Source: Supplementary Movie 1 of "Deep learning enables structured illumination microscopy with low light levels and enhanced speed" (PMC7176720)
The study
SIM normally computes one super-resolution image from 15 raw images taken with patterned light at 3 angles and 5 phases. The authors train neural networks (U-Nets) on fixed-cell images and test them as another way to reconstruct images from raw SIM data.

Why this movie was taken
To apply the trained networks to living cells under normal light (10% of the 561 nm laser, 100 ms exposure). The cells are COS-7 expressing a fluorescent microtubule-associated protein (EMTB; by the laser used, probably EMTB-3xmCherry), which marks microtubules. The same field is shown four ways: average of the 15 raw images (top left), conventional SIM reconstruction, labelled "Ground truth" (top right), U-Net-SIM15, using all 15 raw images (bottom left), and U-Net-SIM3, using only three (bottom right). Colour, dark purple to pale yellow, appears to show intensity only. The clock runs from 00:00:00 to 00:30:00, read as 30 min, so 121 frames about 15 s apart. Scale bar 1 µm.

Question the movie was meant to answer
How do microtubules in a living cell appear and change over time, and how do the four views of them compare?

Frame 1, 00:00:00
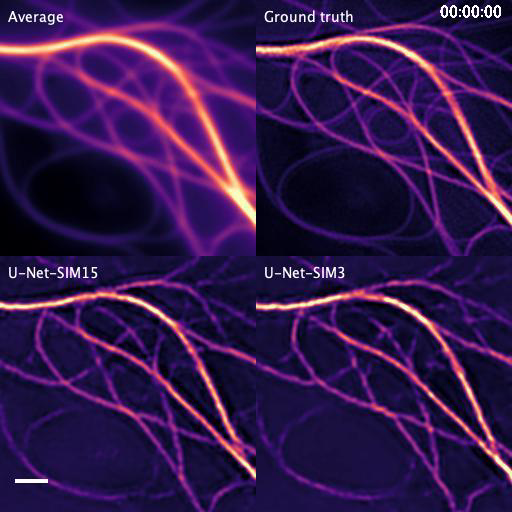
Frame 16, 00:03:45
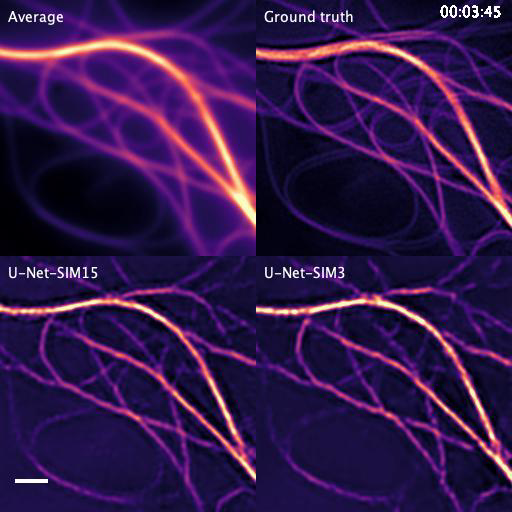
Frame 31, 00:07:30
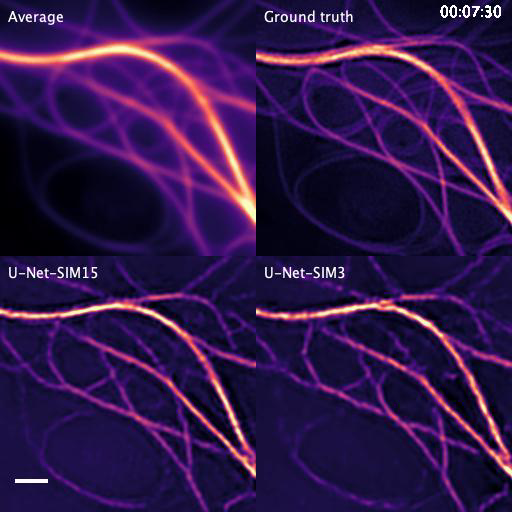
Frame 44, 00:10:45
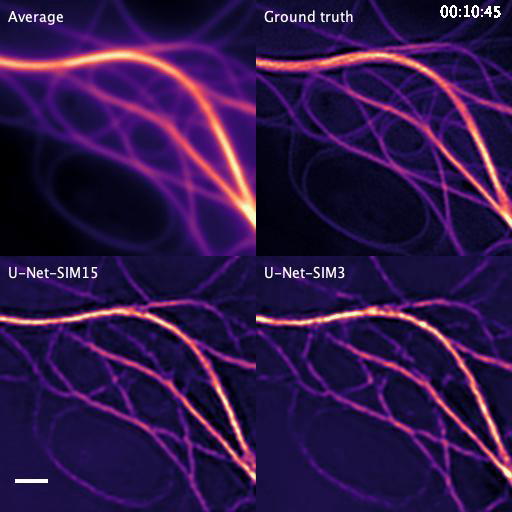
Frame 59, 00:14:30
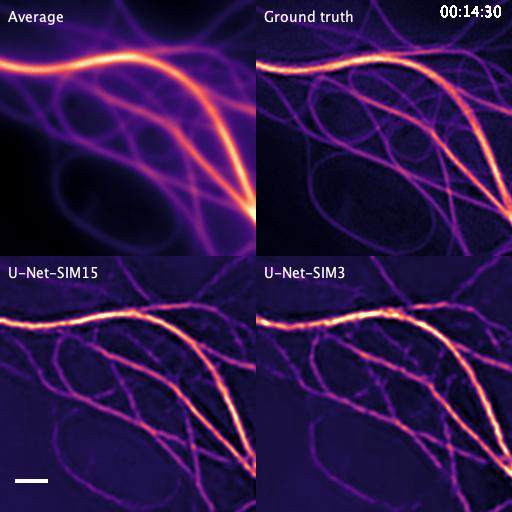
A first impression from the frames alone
A microtubule ring just over 1 µm wide stays closed and curved for the whole movie. Seen: the ring persists in SIM, moves with the strands and does not visibly open or straighten, while U-Net-SIM3 breaks its outline. Known: microtubules have persistence lengths far greater than this radius, so thermal bending cannot make it. Inference: the filament is held by crosslinks or confinement, wraps an unlabelled organelle, or has a damaged and repaired lattice that relaxed into a curve. The ring could also be overlapping arcs of different filaments.

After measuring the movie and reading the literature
Curved microtubule outline persists; ring closure not shown
One round microtubule outline about 1.3 µm across lasts all 30 minutes and moves with its neighbours, but only about half of its edge is visible as a separate thin line, so the movie cannot show that it is one closed ring.

The missing test comes first. A closed ring needs a contour traced all the way round, and this movie does not give one. In the SIM panel a separate thin line covers a median 165 degrees, and 0 of 24 five-frame bins reach 300. The left side is a brighter filament; the top and right are the bright lower strand. I looked for extra brightness where the ring would pass beneath the strand, but the strand's own variation swamps the faint arc. Closure is neither shown nor excluded.

What remains is one curved outline in one cell. Its lower arc is present in 121 of 121 SIM frames; its upper-left arc is clear in 16 of 24 bins. Both stay near the strand as the region moves 1.34 µm. If they belong to one circle, its radius is 0.62-0.69 µm. Some measurements speak against that circle: the arcs shift by several pixels relative to the strand, and fitted separately they give discordant or undefined radii.

The lower arc is also a weak peak in the plain Average panel, nearly lost by frames 101-120, so SIM did not invent it. The upper-left arc is not resolved there. In frames 11-60 the lower arc seems to split. Its width follows that of the thick top strand (detrended r = 0.61; 7.75 against 10.25 px), which suggests reconstruction, although the left filament did not widen then. I draw no conclusion on filament number.

Microtubules have millimetre persistence lengths (PMC11697242), so such a bend must be held. My preferred account, about 60%, is that filaments bow out beside the strand, rejoin or cross neighbouring filaments, and are held by them. That is inference: no cutting, depth or second label exists here. A single coil, or a filament round an unlabelled organelle, remains possible; lattice repair is untested. The other two movies are different low-light fields and offer no control.

The paper's passages and figures that I read use the movie to show reconstruction; Supplementary Fig. 6, at the same light settings, plots bleaching. The nearest known result is PMC3423385: highly curved microtubules in living adipocytes, with an EMTB marker, tubulin and endogenous staining, and loops that form. What is left as new is one small outline that stays for 30 min. Axial imaging of the hidden half, an organelle label or laser cutting would decide its nature.

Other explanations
1) One filament coiled into a closed or overlapping loop. For: joint circle fit. Against: closure seen in 0/24 bins; separate fits to the arcs disagree; the arcs shift relative to each other. Not excluded, because about half is hidden. About 0.12.
2) A filament round an unlabelled organelle. For: rounded shape, darker interior. Against: SIM filtering beside a bright strand can also darken the interior; no organelle label in this movie. Untested. About 0.18; it could coexist with either.
3) Damaged, repaired lattice relaxed to a curve. Untested: no cutting, no lattice marker. About 0.03.
4) The outline is wholly a reconstruction product. Against: lower arc in the Average panel. For, in part: the upper-left arc is not resolved there, as expected either for a weak arc beside bright ones or for an artefact. About 0.05 for the whole outline. The mid-movie splitting is probably reconstruction.

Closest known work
Nearest: PMC3423385 (opened at keyword passages). TIRF of live 3T3-L1 adipocytes. Same: highly curved microtubules seen with GFP- or mCherry-tubulin, with 3xGFP-EMTB and by immunofluorescence of endogenous microtubules; loops that form (mCherry-tubulin, Video S4). Different: insulin-stimulated adipocytes, actively displaced filaments, no 30 min static outline of about 1.3 µm in the passages read. Left as new: only the persistence of a small-radius outline in one COS-7 cell; closure is not shown.
PMC11697242 (opened): microtubules of millimetre persistence length bend strongly in cells; local curvature measured in fibroblasts, no rings in the passages read.
PMC1940000 (opened): looped microtubules in growth cones after Wnt/Dishevelled; neurons.
PMC12933142 (opened): curled, unbundled axonal microtubules on GSK-3beta misregulation; neurons.
Ten searches returned no paper on closed 1 µm rings in COS-7 cells; this covers titles and abstracts of open papers only.

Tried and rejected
Free circle fitting per frame mostly settled at r 26-26.5 px, beyond the later joint fit and at the strand, and was dropped for template tracking. Mid-movie doubling of the lower arc was first taken as two filaments; it co-varies with broadening of the top strand and is not used. The strand-brightness test for a hidden continuation was uninformative. Hairpin and big-oval fits had large residuals or diverged. Some control widths (right filament, loop bottom) were implausibly small or unstable. The ring detector scored crossings as rings and did not rank the real target first. Colour-map index is not calibrated intensity, so filament number was not estimated.

